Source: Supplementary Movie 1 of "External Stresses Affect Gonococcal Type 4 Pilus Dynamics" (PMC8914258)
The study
The authors label the type 4 pili (T4P, thin extracellular polymers) of living gonococci with a fluorescent dye, film them, and measure T4P behaviour with and without external stresses such as antibiotics, hydrogen peroxide and acid.

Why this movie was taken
It is the basic example without stress treatment. The cells (strain Ng226, treated as wild type for pili) carry a cysteine in the major pilin PilE, to which Alexa Fluor 488 maleimide binds. The dye marks pilin in the T4P and also pilin in the cell envelope, so cell bodies are much brighter than single T4P. Cells are single cocci or diplococci, held between a cover glass and an agar pad. Single panel, greyscale, spinning disc confocal. Frames are 0.05 s apart; the printed clock runs from 0.00 to 7.45 s, and playback is in real time. Scale bar 5 µm. Laser light can bleach the dye during filming.

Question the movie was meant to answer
What do the T4P of untreated gonococci look like, and what, if anything, do they do over a few seconds?

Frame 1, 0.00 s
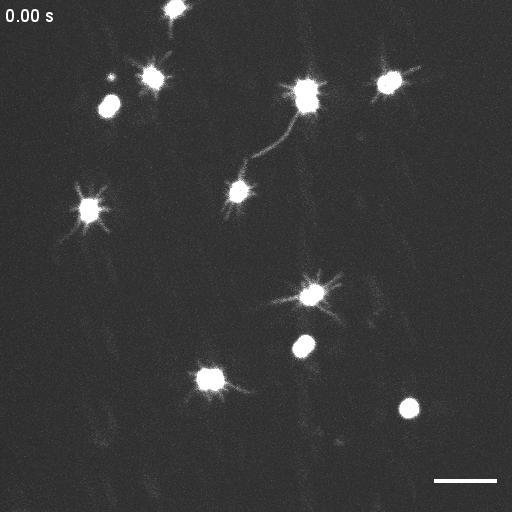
Each gonococcus builds its type 4 pili from PilE subunits held in the inner membrane. From other work, the motor PilF drives assembly at the pilus base, the fibre leaves through the outer-membrane channel PilQ, and PilT drives disassembly, returning pilin to the membrane. Such cycles let the cell probe its surroundings, pull itself over surfaces and draw neighbours into microcolonies. Single gonococcal pili retract at about 1–2 µm/s (PMC3691265), so a few seconds without stress should reveal whether these machines are working.

At the start, most cocci and diplococci carry several pili pointing in many directions, mostly about 1–2 µm long, so assembly sites are spread around the envelope. Labelled pilin in the envelope makes the bodies far brighter and hides pilus bases. Three cells show no pili: they may have retracted them, lack active machines, or hold pili out of focus.

One diplococcus and a single coccus are almost linked by a curved path of roughly 7 µm. The signal drops nearly to background for about 0.5 µm at its sharp bend, so this is probably two pili whose ends nearly meet, though a faint join cannot be excluded. The curve suggests slack rather than a fibre pulled taut. A single frame cannot say which pili are growing, retracting or idle.

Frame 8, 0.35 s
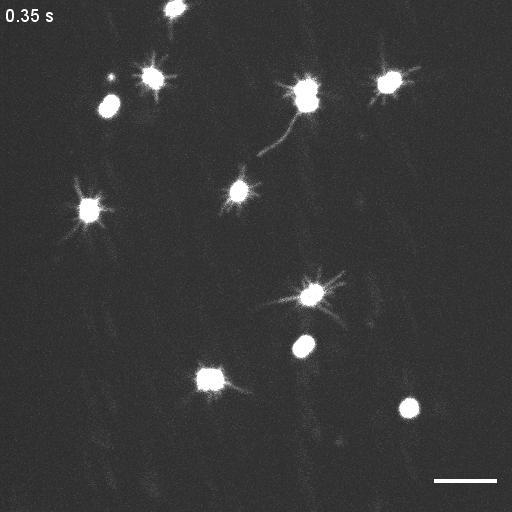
The apparent link between the diplococcus and the coccus resolves into two pili that are both shortening. By 0.10 s a gap clearly separates their ends, and by 0.35 s it is over 1 µm wide. The diplococcus's long pilus has lost about 0.5 µm, roughly 1.4 µm/s on average, slowly at first and then faster after 0.2 s; the coccus's pilus has lost a similar length. This favours two pili over a single fibre, though their ends may only have overlapped or touched weakly before filming began.

The long pilus keeps its bend while its free end draws back along the same path. If PilT removes pilin at the hidden base, as known from other work, the fibre is probably sliding through a narrow track between glass and agar. Neither cell shifts, so retraction here is not visibly pulling a load.

Elsewhere, pili extend on some cells while others shorten, even around the same coccus. Each machine therefore seems to switch independently, although tilting out of focus could mimic some changes. The three bare cells remain bare.

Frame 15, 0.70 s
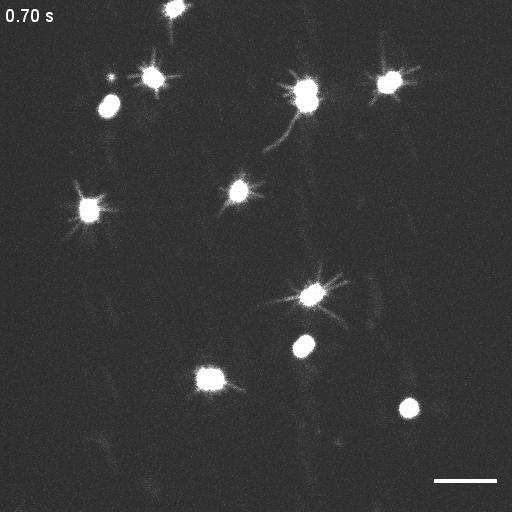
The diplococcus keeps reeling in its long pilus without a visible pause. Its free end draws back another 0.6 µm or so, about 1.6 µm/s. From other work, each pilin adds about 1 nm to the fibre (PMC5059446), so PilT would be returning well over a thousand subunits per second to the membrane. The facing pilus on the coccus also shortens, widening the gap to about 2 µm; neither cell moves, so these pili still show no sign of pulling a load.

Extension runs alongside retraction. The coccus near the small bare diplococcus lengthens its two side pilus projections while its lower one shortens, and the topmost cell extends its downward pilus by about 0.2 µm. The long pilus's partner coccus extends side pili by 0.2–0.3 µm as lower ones recede. Such opposite changes on one cell strengthen the case for locally controlled machines, probably through exchange of PilF and PilT at each base. The coccus beyond the diplococcus, away from the partner, holds its longest pilus unchanged, perhaps pausing.

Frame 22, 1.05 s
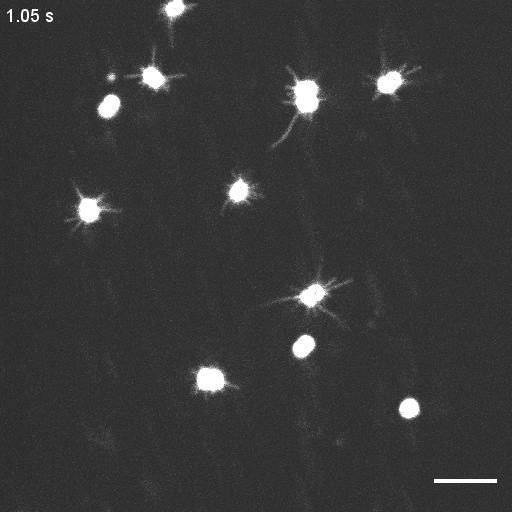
The gonococci keep assembling and disassembling pili side by side, and each machine seems to make its own choice. The diplococcus's long pilus draws in by another 0.7 µm, near 2 µm/s, so it is still retracting after about a second. The same cell extends an upper pilus while shorter ones on its flank recede. The coccus above the lower bare diplococcus gives the clearest contrast: of two neighbouring pili, one shortens by about 0.6 µm while the other grows by about 0.3 µm.

The coccus near the upper bare diplococcus loses its lower pilus into the envelope glow but keeps lengthening its side pili at nearly 1 µm/s. Bleaching cannot explain such growth. A shared cell-wide signal cannot easily explain opposite behaviour on one cell, so the switch probably lies in which motor, PilF or PilT, acts at each base.

The partner coccus now shortens pili it had just been extending. Cell bodies stay put, and the bare cells remain bare.

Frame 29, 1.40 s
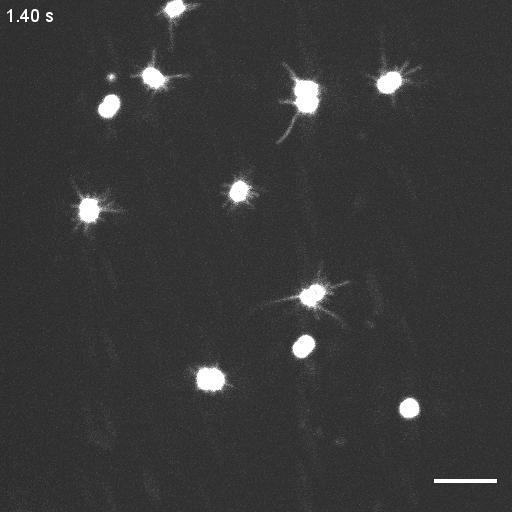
The gonococci now show a single pilus machine changing direction. The coccus near the upper bare diplococcus had been lengthening both side pili, but the one facing the nearby small spot now draws back by about 0.5 µm while the opposite one keeps growing by about 0.3 µm. Retraction starts within about 0.1 s, so any pause is brief. From other work, PilT probably replaces PilF at that base while the other keeps its assembly motor.

The diplococcus's long pilus loses another 0.6 µm, roughly 1.6 µm/s, a little slower than before, perhaps with a brief hesitation early on. The same cell extends its upper pilus by about 0.4 µm, possibly reusing pilin returned to its membrane, though the movie cannot trace subunits. The coccus above the lower bare diplococcus holds two long, faint side pili at nearly constant length while both upper pili on its far side shorten: the one that had been growing has reversed as well.

The partner coccus retracts its lower pilus almost into the envelope glow. No body moves, and the bare cells remain bare.

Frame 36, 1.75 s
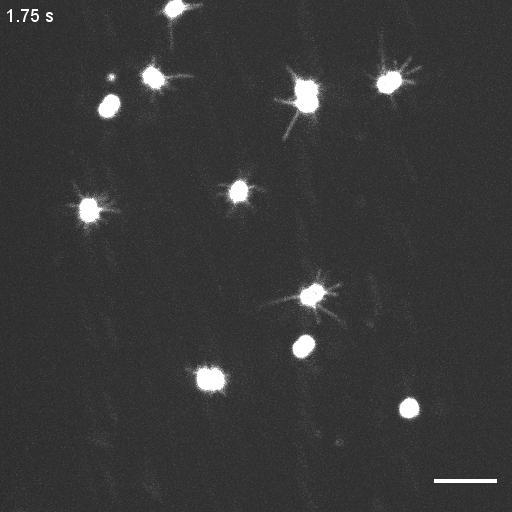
The gonococci keep reversing individual machines, and the diplococcus runs opposite programmes at once. Its upper pilus, which had been extending, now shortens by about 0.4 µm, while the side pilus between its other two long fibres grows by a similar amount. Probably the motors at these bases have swapped, without any cell-wide switch.

Its long pilus keeps retracting, losing roughly 0.5 µm at about 1.5 µm/s. What remains looks almost straight because the free end has been drawn back past the curved stretch; the part near the cell still lies on the path it held at the start. The bend therefore stayed at one place while fibre slid round it, so it was not a fixed kink in the polymer. A narrow track between glass and agar would explain this, and the cell's stillness argues against tension.

The coccus near the upper bare diplococcus draws its spot-facing pilus into the envelope glow, and shortens its upper one, while the opposite pilus still lengthens. The partner coccus now projects longer side pili, so its earlier retraction was not a shutdown. The bare cells remain bare.

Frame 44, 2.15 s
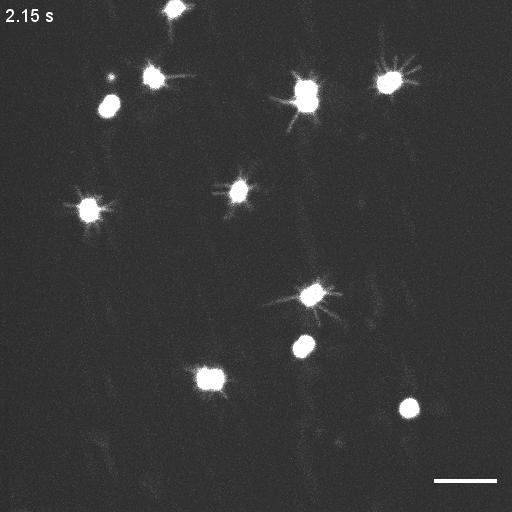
The gonococci keep turning pili around independently, and the diplococcus still runs both programmes at once. Its long pilus shortens by another 0.7 µm (about 1.7 µm/s), so the slower spell was not the start of a stall, while its upper pilus falls back toward the envelope and its side pilus grows at about 0.8 µm/s.

The partner coccus rebuilds a lower pilus where one had nearly vanished and lengthens the side pili facing away from its right-hand pilus, which holds and then starts to shorten. The same site was probably used again, though envelope glow hides its base.

The coccus near the upper bare diplococcus reverses its remaining long pilus: after growing at a steady 0.9 µm/s for two seconds it peaks near 2.05 s and is already about 0.1 µm shorter. Like its spot-facing pilus, it turns within about 0.1 s, so PilT probably takes over soon after PilF lets go. The coccus above the lower bare diplococcus still holds its two long, faint pili, and the topmost cell now retracts both visible pili. Bare cells stay bare, which argues against a brief retracted phase.

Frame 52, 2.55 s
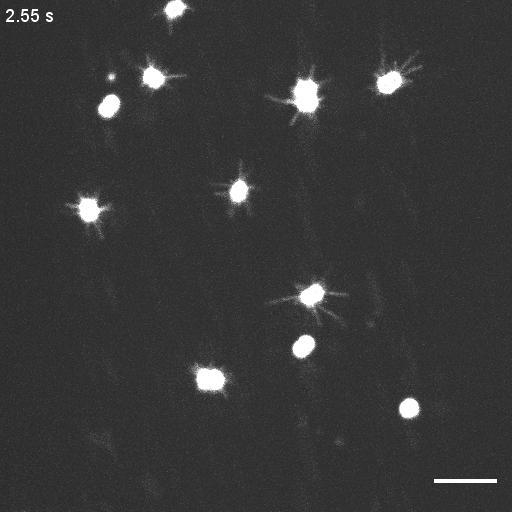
The coccus near the upper bare diplococcus keeps drawing in the long side pilus that had just turned, by about 0.7 µm at 1.6 µm/s. It had grown at only about 0.9 µm/s, so disassembly runs nearly twice as fast as assembly at the same site. That is expected if PilF and PilT, rather than one motor run backwards, set the two speeds.

The diplococcus keeps drawing in its long pilus at roughly 1.6 µm/s, so this one fibre has now retracted almost continuously for 2.5 s. Its side pilus still grows, and two thin new pili emerge at its upper end. The partner coccus extends its upper pilus by about 0.5 µm while its lower-left and right-hand pili recede. The coccus above the lower bare diplococcus extends a pilus by about 0.5 µm, while its two long faint ones still barely change; like the held pilus on the coccus beyond the diplococcus, they show that a pilus can idle while machines on the same cell work.

No cell body moves, and the bare cells remain bare.

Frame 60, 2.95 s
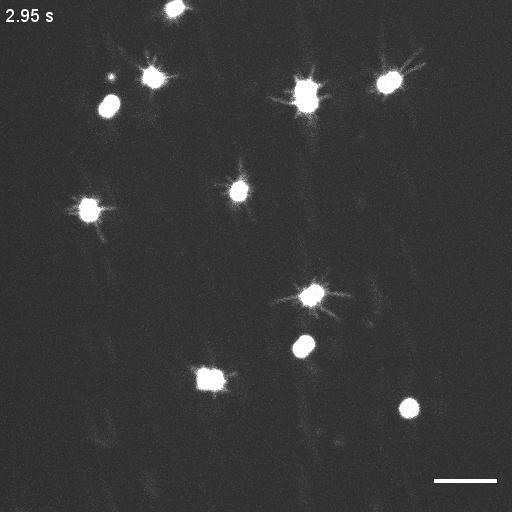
The diplococcus finishes reeling in its long pilus: the last visible stretch slips into the envelope glow by about 2.9 s. PilT has thus probably stayed engaged at one base for nearly three seconds, clearing roughly 5 µm of fibre without the reversals seen in its neighbours. The cell still does not shift, so this pilus apparently pulled on nothing. Its side pilus stops growing and slips back slightly, while a short pilus emerges on the opposite flank.

The coccus near the upper bare diplococcus keeps retracting its long pilus, losing another 0.6 µm at about 1.6 µm/s. The coccus above the lower bare diplococcus ends its long hold: both faint pili, on different sides, begin to draw back at about 2.6–2.7 s, losing roughly 0.4 and 0.7 µm, while a third pilus grows. Two starts so close together could be chance, and the growing one argues against a cell-wide command. The partner coccus extends a faint lower pilus by about 0.4 µm as its side pili shorten. The topmost cell retracts its downward pilus out of sight. The bare cells remain bare.

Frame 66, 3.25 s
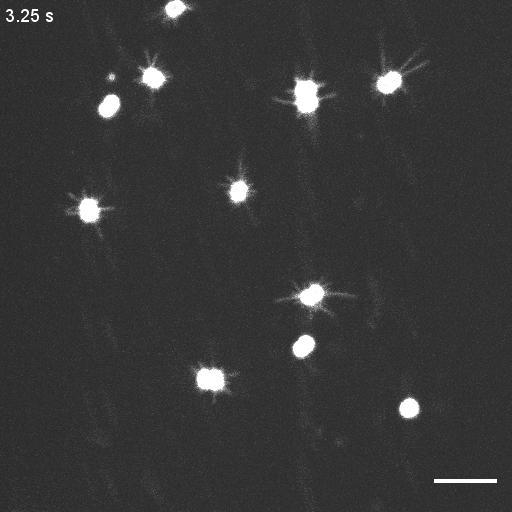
The gonococci keep their pili turning over with no cell-wide direction, and the partner coccus now assembles at two sites at once. It lengthens its upper pilus slightly, its tip fading as it extends, and its lower one by about 0.4 µm, while a side pilus recedes. PilF is probably active at the growing bases and PilT at the shrinking one.

The diplococcus has not shut down after clearing its long pilus. A fibre about 1.5 µm long comes into view at its lower end within about 0.3 s, too fast for growth at the usual 1 µm/s, so it probably swung into the focal plane. Meanwhile one side pilus draws back by about 0.4 µm as the newer pilus on the opposite flank grows by a similar amount. The coccus above the lower bare diplococcus extends one side pilus, shortens its two formerly held ones, and starts a lower pilus.

The coccus near the upper bare diplococcus draws its long side pilus almost into the envelope glow, still at about 1.6 µm/s, while extending an upper and a lower pilus. Bodies stay in place, and the bare cells remain bare.

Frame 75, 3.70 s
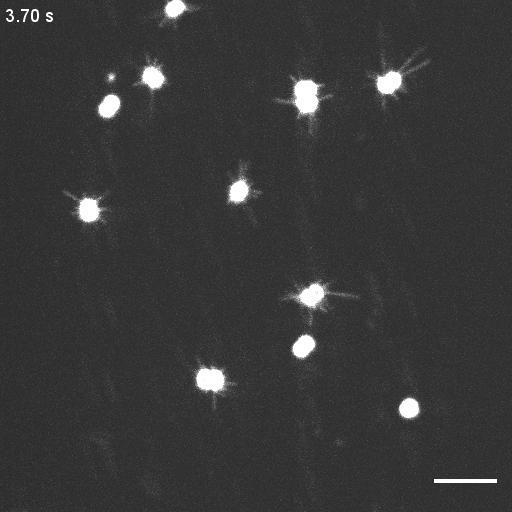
The gonococci keep turning pili over, but loss now outweighs gain: less fibre shows around the cells than at the start, far more than the slight dimming of the dye could remove. The coccus near the upper bare diplococcus extends a lower pilus by about 0.4 µm, while its two upper pili draw back by 0.3–0.4 µm. Its lower side had lost a pilus into the envelope glow near 1 s, so a machine there has probably restarted, or a neighbouring one has fired.

The partner coccus reverses its upper pilus, which loses roughly 0.5 µm, while a second fibre just beside it grows by about 0.3 µm. Two machines sitting close together thus run in opposite directions. A side pilus emerges as the lower one persists.

The coccus above the lower bare diplococcus retracts two pili while its long opposite one grows a further 0.2 µm. It also extends a lower pilus toward that bare cell, to within about 0.7 µm, so there is no sign of contact or pulling. Cell bodies stay put, and the bare cells remain bare.

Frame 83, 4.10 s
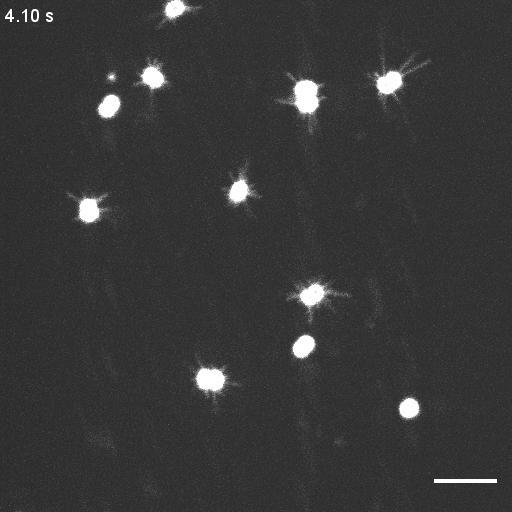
The gonococci now show how local pilus control is: the coccus beside the diplococcus, on the side away from the partner coccus, holds two nearly parallel pili, and one loses about 0.6 µm while its neighbour stays almost unchanged. Pausing there is not general to the cell, nor even to that side of its envelope. Probably PilT works at one base while the other has no active motor, or a stalled one.

The coccus above the lower bare diplococcus reverses its long side pilus within about 0.1 s and draws it back by about 0.7 µm, and shortens the opposite one too. Its lower pilus slips back by about 0.2 µm without having reached the bare cell, and neither body moves, so there is still no sign of attachment or pulling.

The diplococcus extends its upper pilus by roughly 0.3 µm as a flank pilus sinks toward the envelope glow, and the partner coccus shortens its lower pilus by about 0.6 µm. The leftmost coccus lengthens one upper pilus while shortening the other. The bare cells remain bare.

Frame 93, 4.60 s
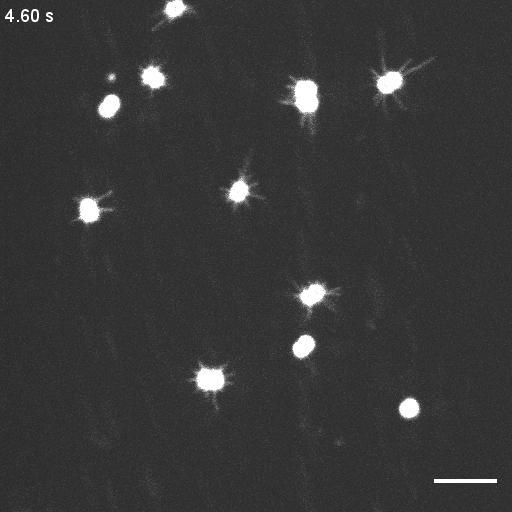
The gonococci keep cycling their pili, and a coccus now refines my last note. In the one beyond the diplococcus, away from the partner coccus, the parallel pilus that had stayed nearly constant lengthens by about 0.3 µm, while its neighbour shortens by a further 0.6 µm. That pilus was therefore paused rather than permanently stalled; PilF probably re-engaged at its base while PilT stayed on the next one. The same cell also extends a lower pilus.

The partner coccus lengthens the right-hand fibre of its upper pair by about 0.6 µm, while the left-hand one keeps retracting, so each still follows its own machine. The coccus near the upper bare diplococcus pulls its lower pilus into the envelope glow, leaving only short stubs, as it might when several retractions happen to coincide.

The coccus above the lower bare diplococcus retracts its long side pilus by about 0.8 µm, and draws its lower one back by a further 0.3 µm, ending that approach to the bare cell without contact. The diplococcus shows additional fibres at its lower end. Bodies stay put; bare cells remain bare.

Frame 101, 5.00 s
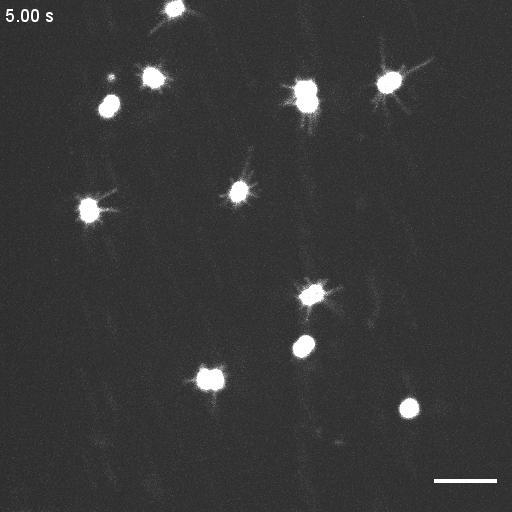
The gonococci still time assembly and retraction base by base, although neighbouring machines can briefly agree. The leftmost coccus, which earlier ran its two long pili in opposite directions, now extends both by roughly 0.4 µm, or about 1 µm/s. With so many short cycles, independent machines should coincide now and then, so this does not need a shared command.

The coccus beyond the diplococcus completes the contrast between its parallel pili: the shrinking one sinks toward the envelope glow, while the one that had just lengthened holds its length again. Growth in steps between holds suggests that PilF can let go without PilT taking over. Its lower pilus grows by about 0.5 µm. The partner coccus extends its upper pilus by about another 0.3 µm as a lower side pilus recedes by roughly 0.5 µm, and the lowest piliated diplococcus loses several short side pili together.

The coccus above the lower bare diplococcus extends its lower pilus again, by about 0.4 µm, leaving a visible gap of about 1 µm. No body moves, and the bare cells show no clear pili.

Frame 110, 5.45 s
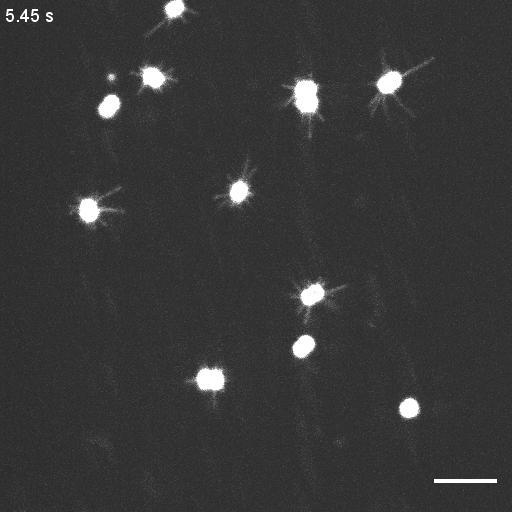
The gonococci refill their pilus cover wherever retractions happened to coincide. The coccus near the upper bare diplococcus, reduced to short stubs around 4.6 s, now extends several pili on both flanks by roughly 0.4 µm. That loss was therefore not a shutdown; PilF is probably engaging again at several bases.

The coccus beyond the diplococcus runs all three states at once: the shrinking one of its parallel pili loses its last visible 0.6 µm, two lower ones lengthen by nearly 0.5 µm, and the surviving parallel pilus stays paused. At the diplococcus's lower end, the central fibre grows by about 0.3 µm while its flanking fibres recede. The partner coccus reverses its longest upper pilus, losing about 0.8 µm at roughly 1.7 µm/s, as a left one extends.

The leftmost coccus lengthens both long pili at nearly 1 µm/s, slower than the retractions on other cells, until the upper one levels off near 5.4 s, and it projects a new lower one. The coccus above the lower bare diplococcus holds its lower pilus extended, still without visible contact. Bodies stay put; bare cells remain bare.

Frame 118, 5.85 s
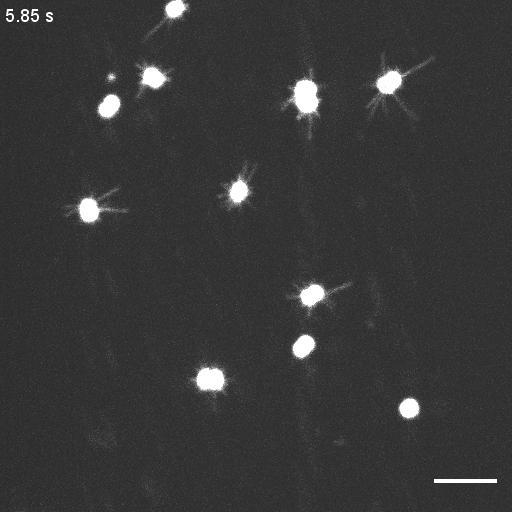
The coccus above the lower bare diplococcus withdraws its lower pilus, drawing back about 0.6 µm. This ends its second reach toward that cell: it had extended from about 4.6 s, held for roughly half a second, and turned near 5.6 s. Neither body moves, so this was probably an unproductive reach that never attached. Its side pilus meanwhile grows by 0.3–0.4 µm, so retraction was again triggered at one base.

Leftmost-coccus pili, which had agreed, now part ways: one keeps growing at about 1 µm/s until about 5.75 s, the other slips back by about 0.2 µm, and the new lower one disappears into the envelope glow. That fits my view that their synchrony was chance. The partner coccus swaps roles between its paired upper pili, the longer shrinking by about 0.4 µm as its neighbour grows by a similar length, which supports two separate machines.

The diplococcus projects a pilus from its upper end again, and its central lower fibre holds. The coccus near the upper bare diplococcus already loses some flank pili while extending its lower one, so its recovery was partial. The bare cells remain bare.

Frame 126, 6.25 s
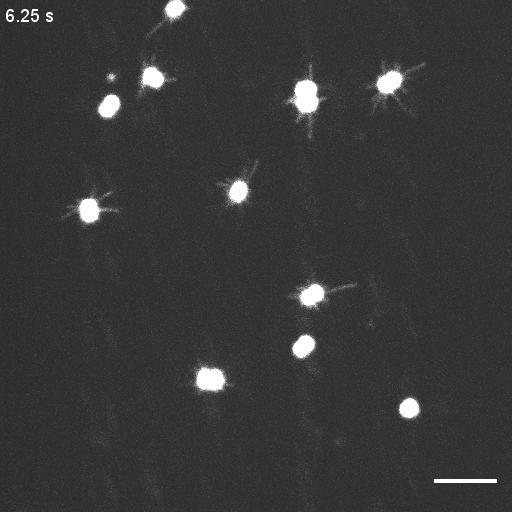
The gonococci lean toward retraction over this interval, yet every cell that loses fibre still seems to build somewhere. The leftmost coccus ends the split I noted: its growing pilus has reversed, and both long pili now draw back by about 0.6–0.8 µm while a pilus on the opposite flank lengthens slightly. Agreement, disagreement and agreement again, in the opposite direction, fits separately timed machines.

The coccus beyond the diplococcus draws in its long pilus, probably the surviving parallel one, by about 0.8 µm, mostly after 6.0 s, so its long pause was probably a wait for PilT. The partner coccus again sets its paired upper pili against each other, one growing by about 0.4 µm while the other sinks back toward the envelope.

The coccus above the lower bare diplococcus loses its lower pilus into the envelope glow without moving either cell, supporting a failed reach, while its side pilus keeps growing. The diplococcus extends its upper pilus by about 0.4 µm as its lower central fibre stays paused. The bare cells remain bare.

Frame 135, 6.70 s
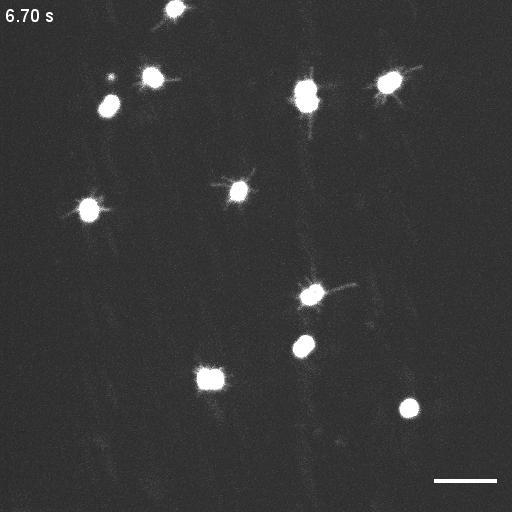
The gonococci still lean toward retraction, but growth continues alongside it. The partner coccus reverses the upper pilus it had just lengthened, drawing it back by about 0.7 µm, while its left pilus grows by roughly 0.5 µm. Both move gradually, as expected if PilT removes pilin at one base and PilF adds it at another.

The leftmost coccus draws both of its long pili back by a further 0.7 µm or so, yet its opposite pilus holds. The coccus beyond the diplococcus loses more than 1 µm from its lower-right pilus, at over 2 µm/s, as its long one recedes only about 0.3 µm. Bleaching alone would not shorten two fibres on one cell so unequally.

The coccus above the lower bare diplococcus stops extending its long side pilus, perhaps pausing before reversal. The coccus near the upper bare diplococcus loses its lower pilus but extends a side one by about 0.4 µm. Bodies stay put; bare cells remain bare.

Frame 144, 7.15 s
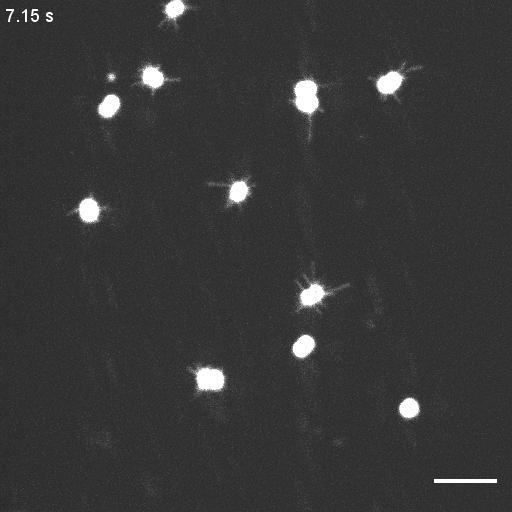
The coccus above the lower bare diplococcus ends the brief pause I noted in its long side pilus, which draws back by about 0.5 µm while several upper pili lengthen by 0.3–0.5 µm. Growth, pause and retraction have now followed each other at that site, as expected if PilF lets go before PilT engages. Because the same cell still builds pili elsewhere, that change of motor is probably local.

The partner coccus shortens its upper pilus by about 0.7 µm, into the envelope glow, while its left pilus gains only about 0.3 µm. The diplococcus retracts its upper pilus into the envelope glow, while its lower central fibre, held until about 7.0 s, lengthens by about 0.2 µm, another short step between holds. The coccus beyond it holds its long pilus, so that retraction has paused, while a short fibre emerges beside it.

The leftmost coccus keeps shortening both long pili. Growth on the lowest piliated diplococcus's upper-left flank shows the recent lean toward retraction is not general. Bodies stay put; bare cells remain bare.

